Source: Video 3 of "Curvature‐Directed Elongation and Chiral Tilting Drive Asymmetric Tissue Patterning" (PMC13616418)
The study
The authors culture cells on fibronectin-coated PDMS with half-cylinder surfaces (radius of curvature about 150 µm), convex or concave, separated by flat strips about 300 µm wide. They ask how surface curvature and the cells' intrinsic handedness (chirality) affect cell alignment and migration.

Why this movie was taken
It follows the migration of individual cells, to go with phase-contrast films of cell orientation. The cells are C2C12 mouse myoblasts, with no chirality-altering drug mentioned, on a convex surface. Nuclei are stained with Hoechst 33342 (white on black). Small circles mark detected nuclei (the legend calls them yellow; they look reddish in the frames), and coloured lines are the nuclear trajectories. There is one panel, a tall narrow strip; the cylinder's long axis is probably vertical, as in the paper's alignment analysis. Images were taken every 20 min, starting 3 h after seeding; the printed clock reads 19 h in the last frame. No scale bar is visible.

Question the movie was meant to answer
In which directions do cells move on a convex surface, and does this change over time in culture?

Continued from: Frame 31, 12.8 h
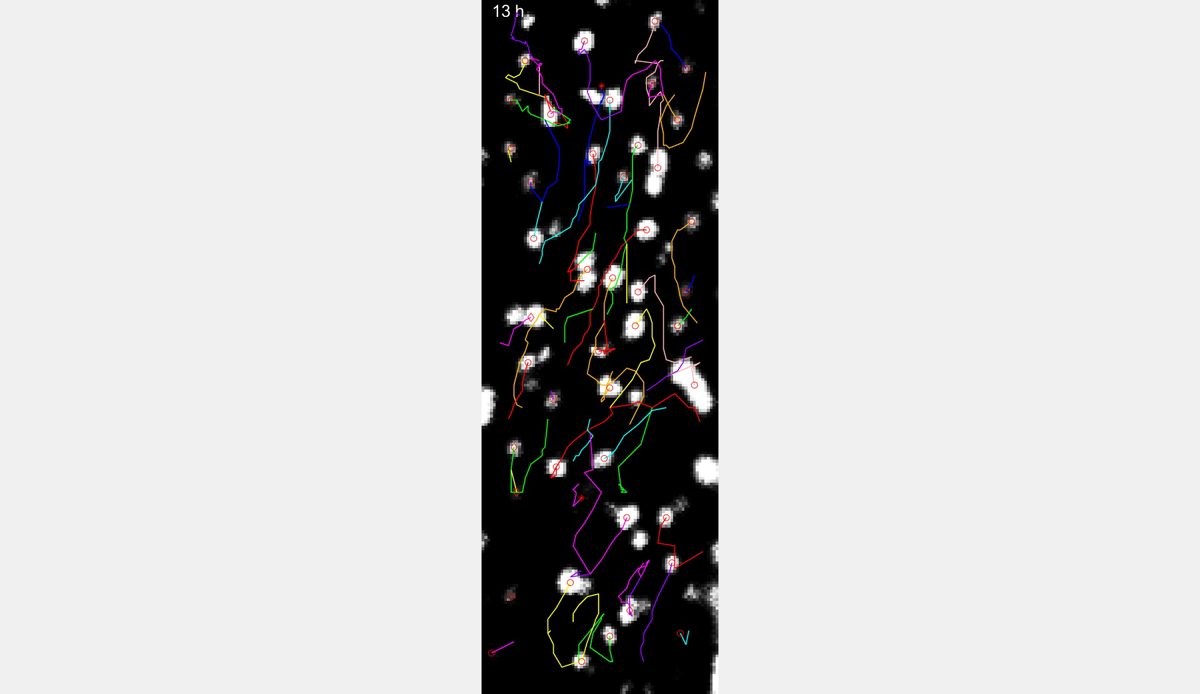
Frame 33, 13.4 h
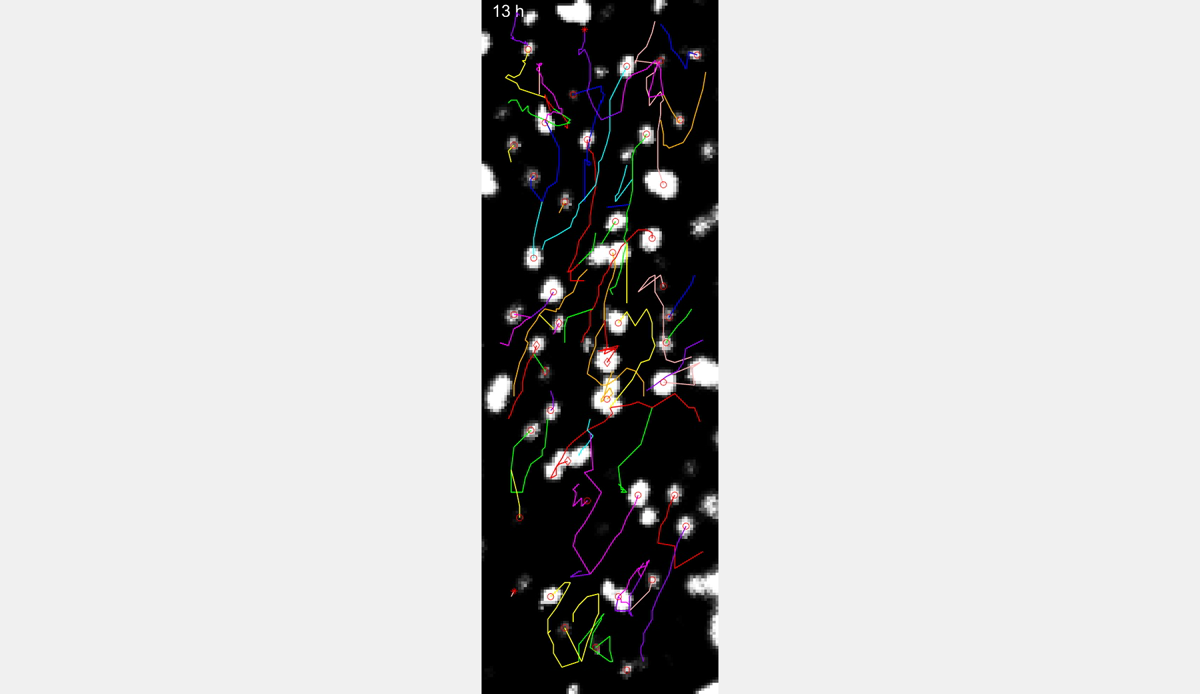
The myoblasts remain split between two opposed groups sharing one tilted axis, and each holds its polarity over 40 min. Two mid-strip nuclei continue toward the foot together, by about one and a half diameters, along the shared lean. Below them, four nuclei climb about one diameter with the same tilt. Their apparent track reversals in mid-strip are identity swaps. Opposite travel on one line fits an axis set by curvature, perhaps tilted by handedness, with direction chosen locally.

Contacts remain reversible. The bright right-flank body turned from axial to cross-axis, then parted into at least two nuclei across the axis, so it was a cluster, not a fused cell, and curvature does not forbid transverse moves. The lobed left-flank pair also separated, diagonally along the lean. Meanwhile, two mid-strip nuclei met nearly side by side and then stacked axially, perhaps as their bodies aligned. Below them, two others converged across the axis into an oblique chain; one had first become two-lobed, possibly by division or overlap.

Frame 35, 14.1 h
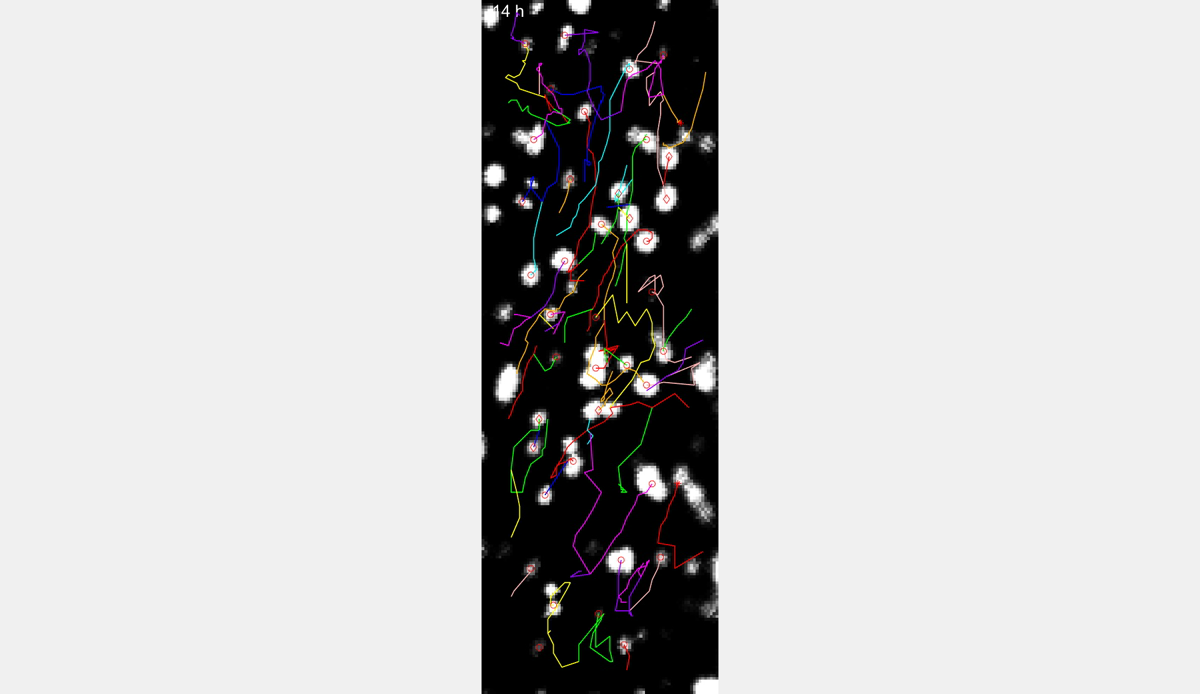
The myoblasts keep using one common axis in both directions, and contact does not always make them turn back. On the left, a descending nucleus and a climbing one pass side by side and continue, so contact inhibition of locomotion is conditional here. Three upper mid-strip nuclei climb nearly two diameters together, and a bright body near the foot climbs about two.

The descending mid-strip pair has bunched up behind slower cells. The rear descending nucleus stacks axially on the one ahead, while the overlapped body below opens up: one nucleus escapes upward and sideways, leaving a cross-axis pair. The oblique chain also breaks, sending a nucleus toward the foot along the shared lean. Crowding is probably starting to limit persistence.

In the upper right, a broad bright body opened axially into two nuclei that separated. This looks like mitosis but is probably an encounter ending, because the two nuclei that had met and stacked there about an hour earlier had stayed together as that body. Near the foot, a bright nucleus, broad across the axis, gives way to two smaller ones that part axially. That is the better mitosis candidate, although a faint neighbour lies close by.

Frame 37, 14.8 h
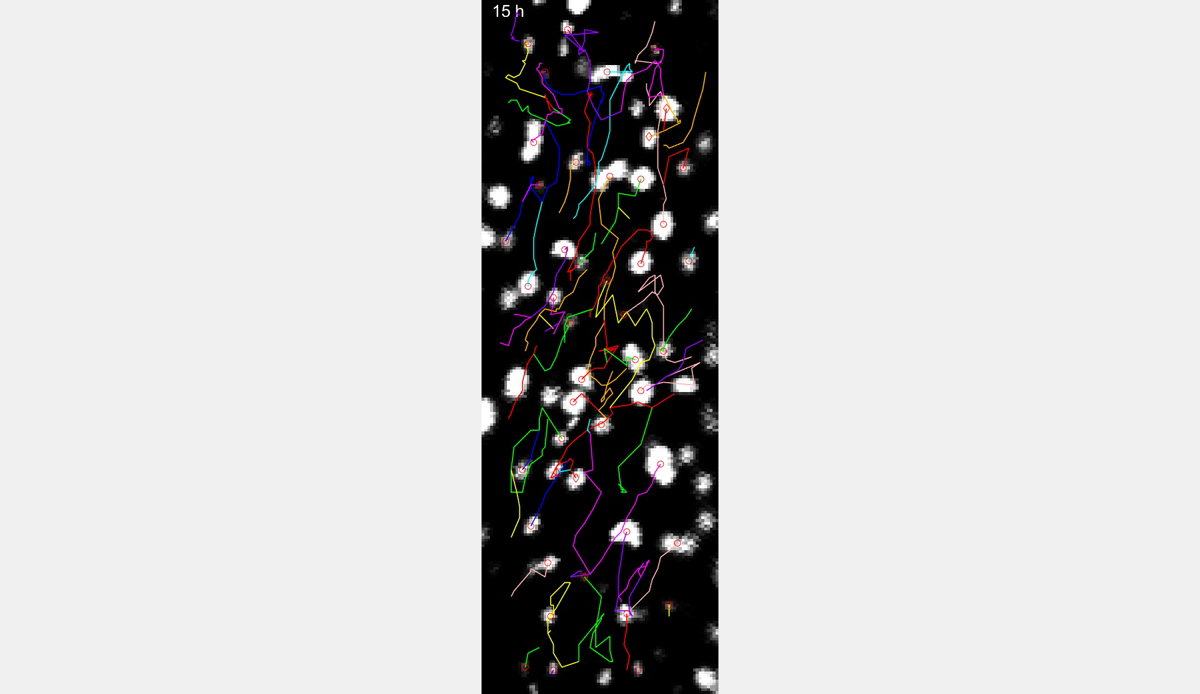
The myoblasts keep sorting into opposed streams on one shared axis. Three upper mid-strip nuclei climb together for 40 min, about one to two diameters, while two right-hand neighbours descend about one diameter beside them; nearer the foot, three bright bodies climb more than half to about one and a half diameters. The climbing trio has bunched into a row across the axis, so cells sharing a direction still jostle sideways.

The mid-strip collision has loosened without a full reversal. Its stacked nuclei parted along the shared lean, then both shifted slightly toward the foot, so contact here slowed cells rather than repelling them. Near the top, a climbing nucleus ran into another and now lies across the axis beside it. On the right flank, a bright body moved inward, again showing that transverse travel remains possible.

The two upper-right nuclei that had been overlapped are now far apart, one climbing and one descending. They have taken opposite directions along the axis after contact, as contact inhibition could produce, but the upper one passed through a cluster, so its identity is uncertain. Below mid-strip, a track's sharp turn is an identity swap: the faint nucleus kept climbing.

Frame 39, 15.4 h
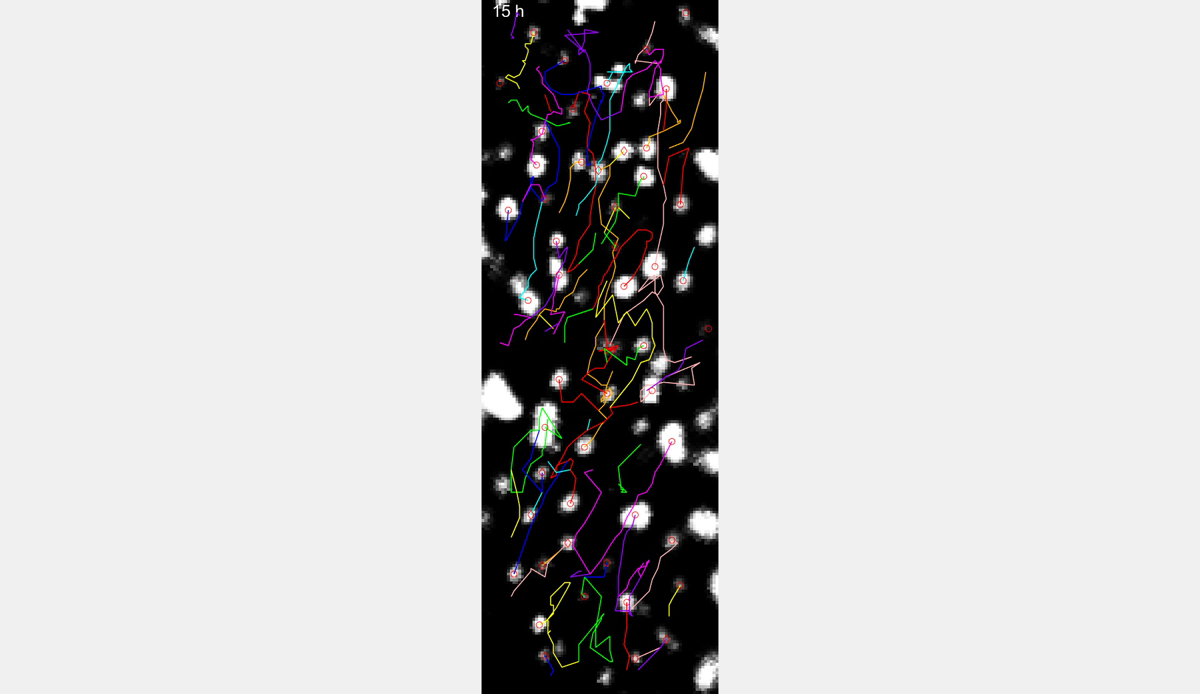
The myoblasts on the left mid-flank jostled across the axis and then escaped along it, so crowding can push cells around the ridge while axial travel remains the usual way out. Within 20 min, two bright nuclei shifted sideways into a tight cluster, probably with a fainter neighbour. It then opened axially, leaving one nucleus about two diameters above a still-merged body. Beside it, two bright nuclei joined into one large mass at the flank, which signals clustering, not fusion.

Farther up, two right-of-centre nuclei kept descending together along the shared lean, by about one to two diameters, while two large bodies in the lower strip climbed with the same tilt, each probably two nuclei overlapping and travelling together. The shared axis with local choice of direction therefore persists. The climbing trio lost its row as only its middle member clearly advanced. On the left flank, opposed cells met and formed an axial file.

On the right flank, a bright nucleus broad across the axis gave way to smaller, dimmer bodies. Division is possible, but crowding hides their origin.

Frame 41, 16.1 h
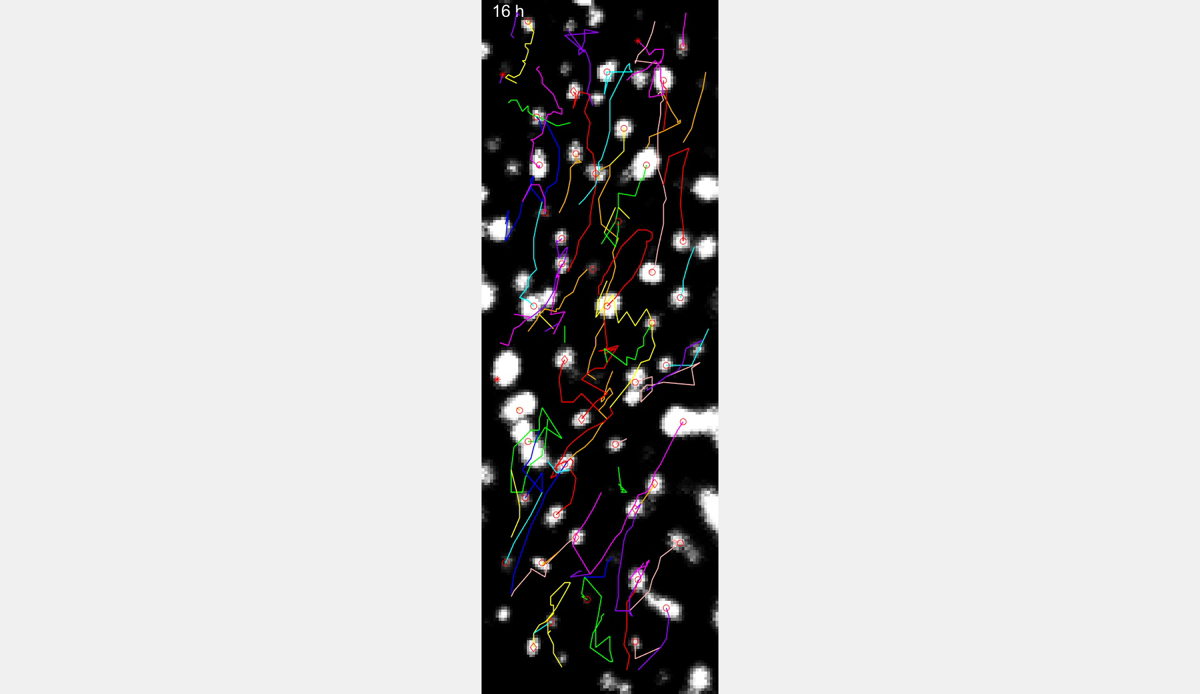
The left-flank myoblasts now show that crowding is temporary: their large bright mass stretched into a chain and then opened mainly along the axis into at least three separate bodies. This supports clustering rather than fusion. Cells probably use free space along the ridge once contacts relax, since that route needs little bending.

The shared tilted axis still carries opposed travel. Three nuclei below mid-strip descend together along the lean, by about one to one and a half diameters, while a neighbour to their left climbs about one. On the right flank, one descends roughly two diameters as a large bright body below climbs with the lean. That climber then meets a body at the edge, forming a cross-axis bar, so contact can still interrupt axial travel.

In the lower strip, a large climbing body elongated along the lean and gave two smaller nuclei of ordinary size. This resembles mitosis, but the body had formed nearly three hours earlier when one climbing nucleus caught another, and it kept about twice a single nucleus's area since. More likely, two cells that had travelled together are parting along the migration axis.

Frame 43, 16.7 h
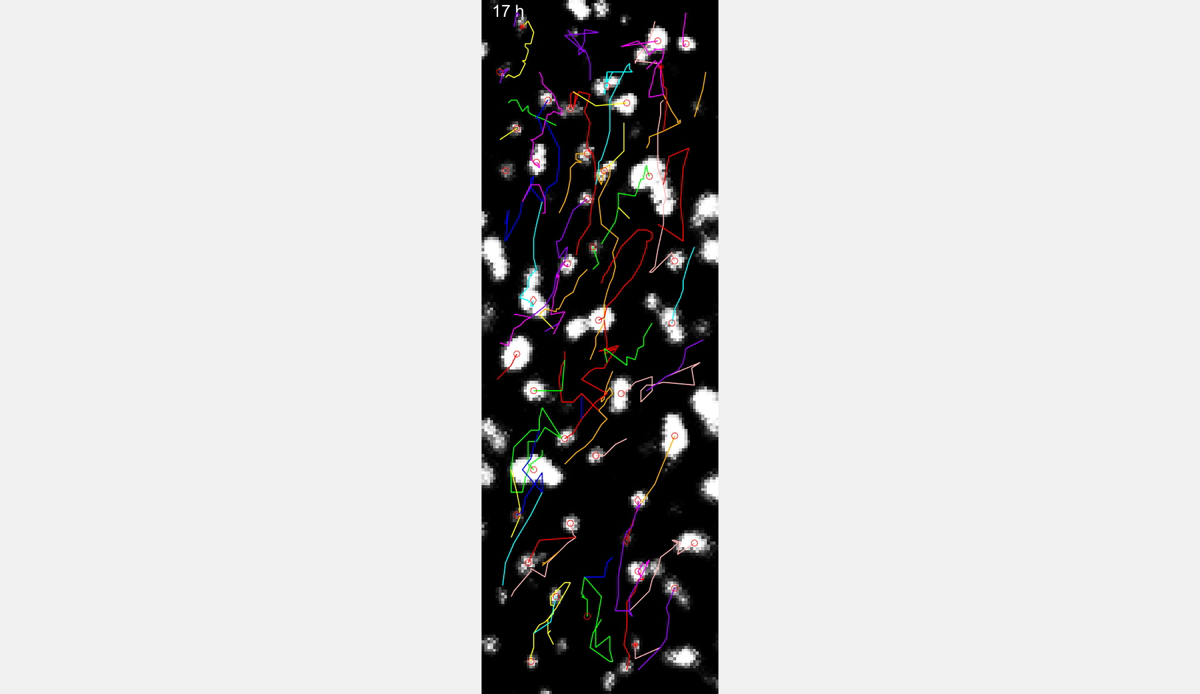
The myoblasts still use the ridge axis as their escape route, but contacts keep re-forming, so crowding eases only briefly. The left-flank chain did not fully disperse: its top member climbs about one diameter and another slips toward the edge, while the rest, probably joined by a neighbour moving in sideways, gather into a broad cross-axis cluster.

The right-flank bar has parted. Its inner body then became elongated along the axis, apparently because the upper of the two recently parted lower-strip nuclei climbed into it along the lean. Its former partner barely moved, so cells that had travelled together need not keep a shared polarity once apart.

Contacts also form between bright bodies higher up. Right of centre, a large bright nucleus and its smaller descending neighbour gave way within 20 min to an oblique chain of three compact bodies. A division is possible, but an unseen arrival could also explain the third. The upper bodies of the chain then joined the foot side of a large mass, while the lowest kept descending; the tracks there cannot be trusted. In mid-strip, a climber meets a slowly descending bright nucleus and lies beside it. Local contact probably stalls these cells, while curvature sets only the usual line of travel.

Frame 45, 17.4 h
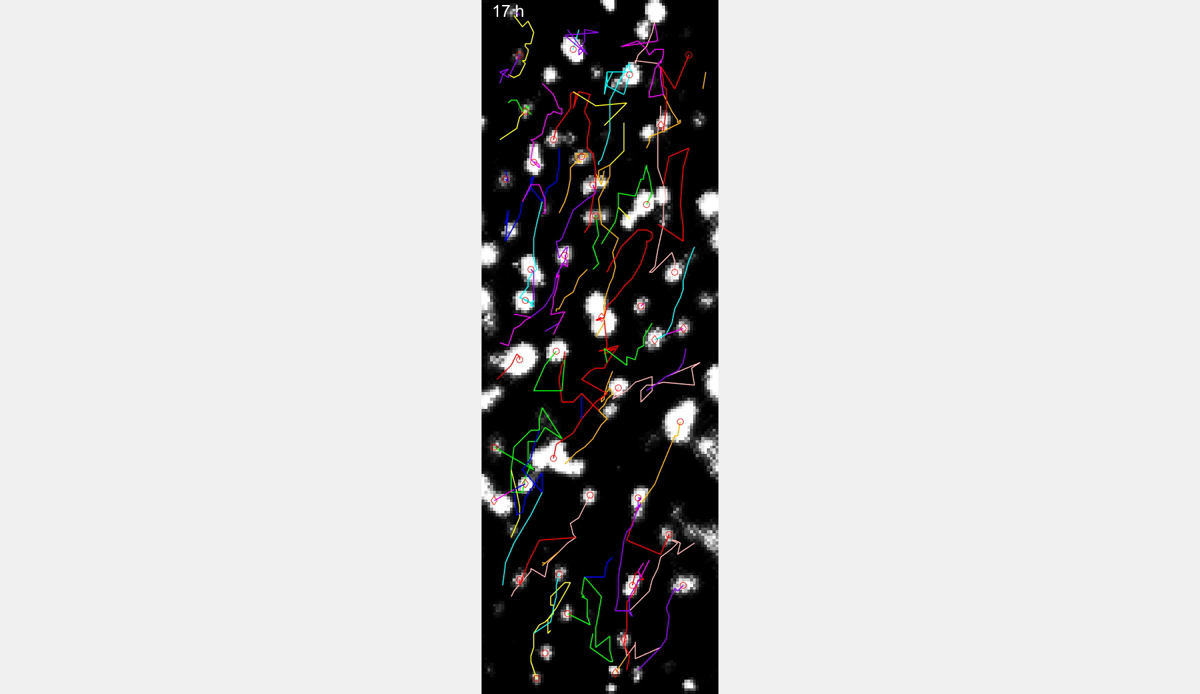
The myoblasts are exchanging partners rather than dispersing, and contacts resolve both along and across the ridge. In mid-strip, two touching nuclei changed from side by side to an axial stack within 40 min, passing through one broad overlapping body. As in similar earlier pairs, their unseen cell bodies may be rotating to reduce bending. On the right, however, an elongated pair did the reverse: it turned across the axis and parted almost sideways, so this ordering is not obligatory.

The left-flank cluster opened into at least three bodies, then partly re-formed as a descending nucleus joined it, while others separated toward the edge. The large upper-right mass also broke up; two nuclei above it probably escaped toward the top.

Between contacts, single cells still climb with the shared lean: one left of centre covers about two and a half diameters and one in the lower strip nearly two. Crowding therefore interrupts axial travel locally without abolishing it.

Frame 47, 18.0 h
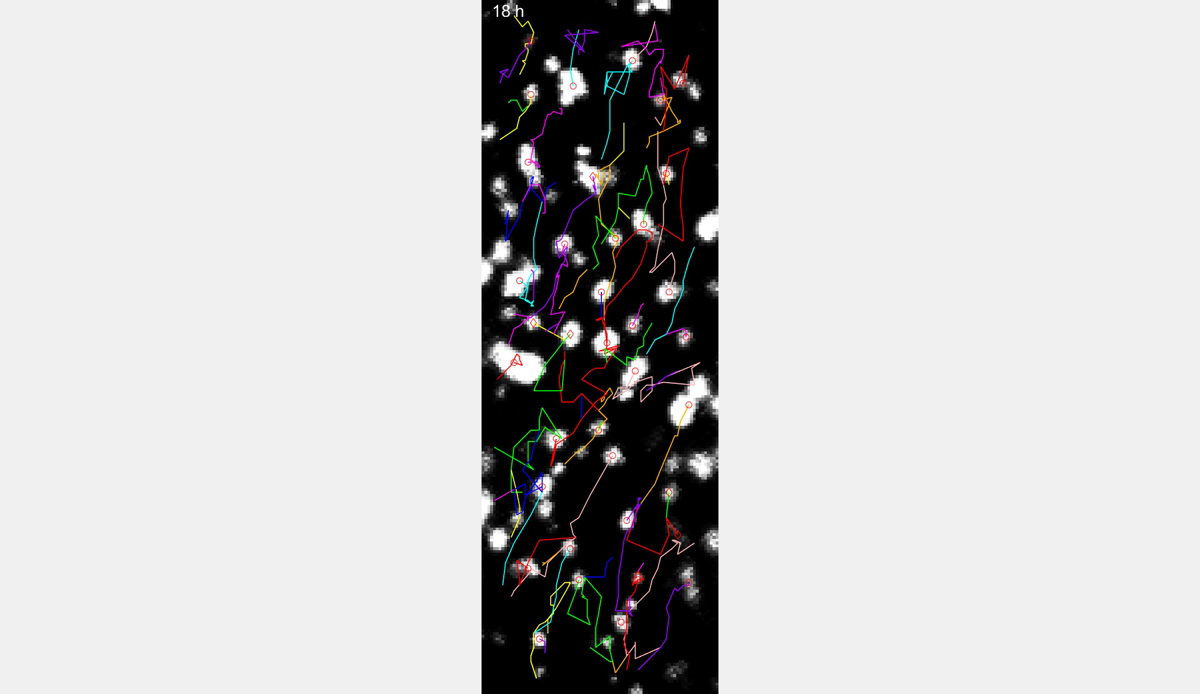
The myoblasts are dissolving older contacts, mostly along the ridge, as new ones form, so no lasting order is emerging from crowding. The mid-strip axial stack parted along the axis to about two diameters. The broad cluster in the left lower-middle strip first swung from across the axis to along it, then opened into a loose, mainly axial chain. This again fits cells escaping by the route that needs least bending, although their bodies are unseen.

Opposed travel on the shared lean still brings cells together. Right of centre, one nucleus descends about two diameters and stacks obliquely on a nearly stationary neighbour, where their tracks appear to swap. The right-flank mass also becomes an oblique pair, probably because an edge nucleus moved inward; on the left flank, a joining neighbour broadens the large body.

In open space below mid-strip, a lone climber keeps a steady speed along the lean, covering more than two diameters. Its persistence fits contact, rather than curvature, being what stalls cells.

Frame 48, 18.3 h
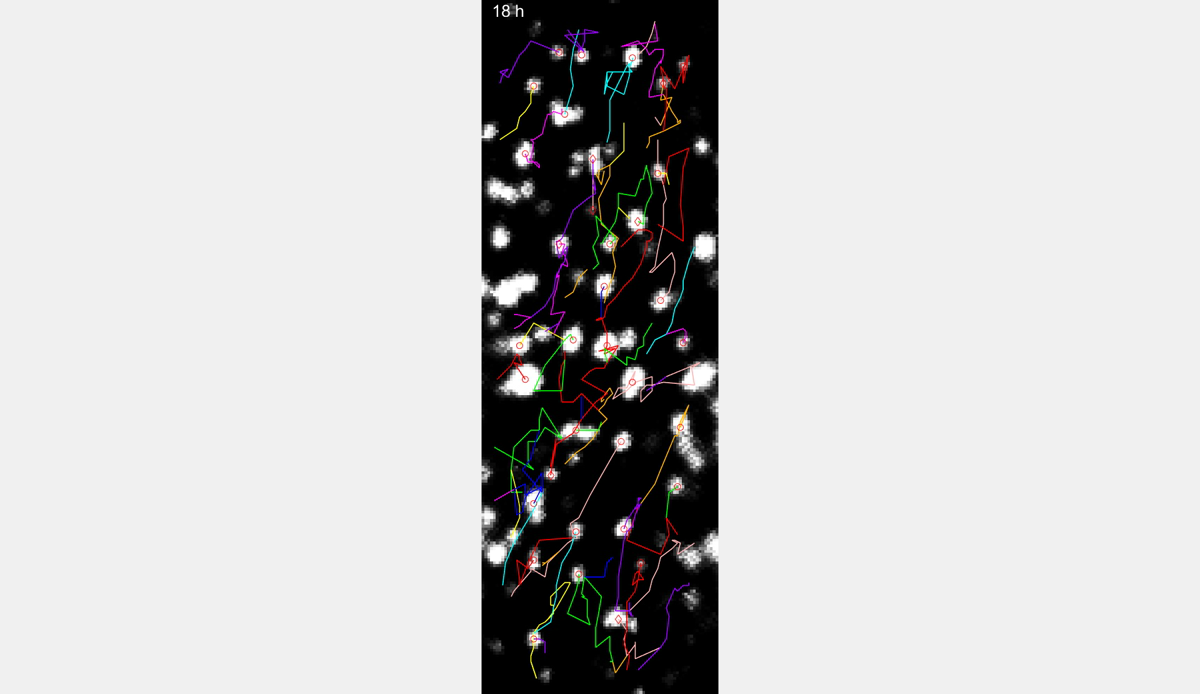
The myoblasts are exchanging contacts again, and old ones open along the ridge as new ones form across it. The right-flank oblique pair has parted mainly along the axis: its lower member slipped about one diameter toward the foot, while the upper stayed in a broad mass at the edge. The left lower-middle chain opened axially into two bodies. Cells leaving contact probably take the least-bent route.

New contacts have the opposite geometry. In mid-strip a smaller nucleus moved down and inward to lie beside a large one, and below mid-strip two nuclei converged into a cross-axis bar. Obstruction by neighbours could hold cells there temporarily, although their bodies are unseen. The oblique stack right of centre now looks like one compact body, which means overlap, not fusion.

The lone climber advances another diameter along the lean, still without obvious nuclear contact, supporting crowding as the local brake. Near the top, two clusters loosen into smaller bodies, but 20-min sampling leaves their parentage uncertain.

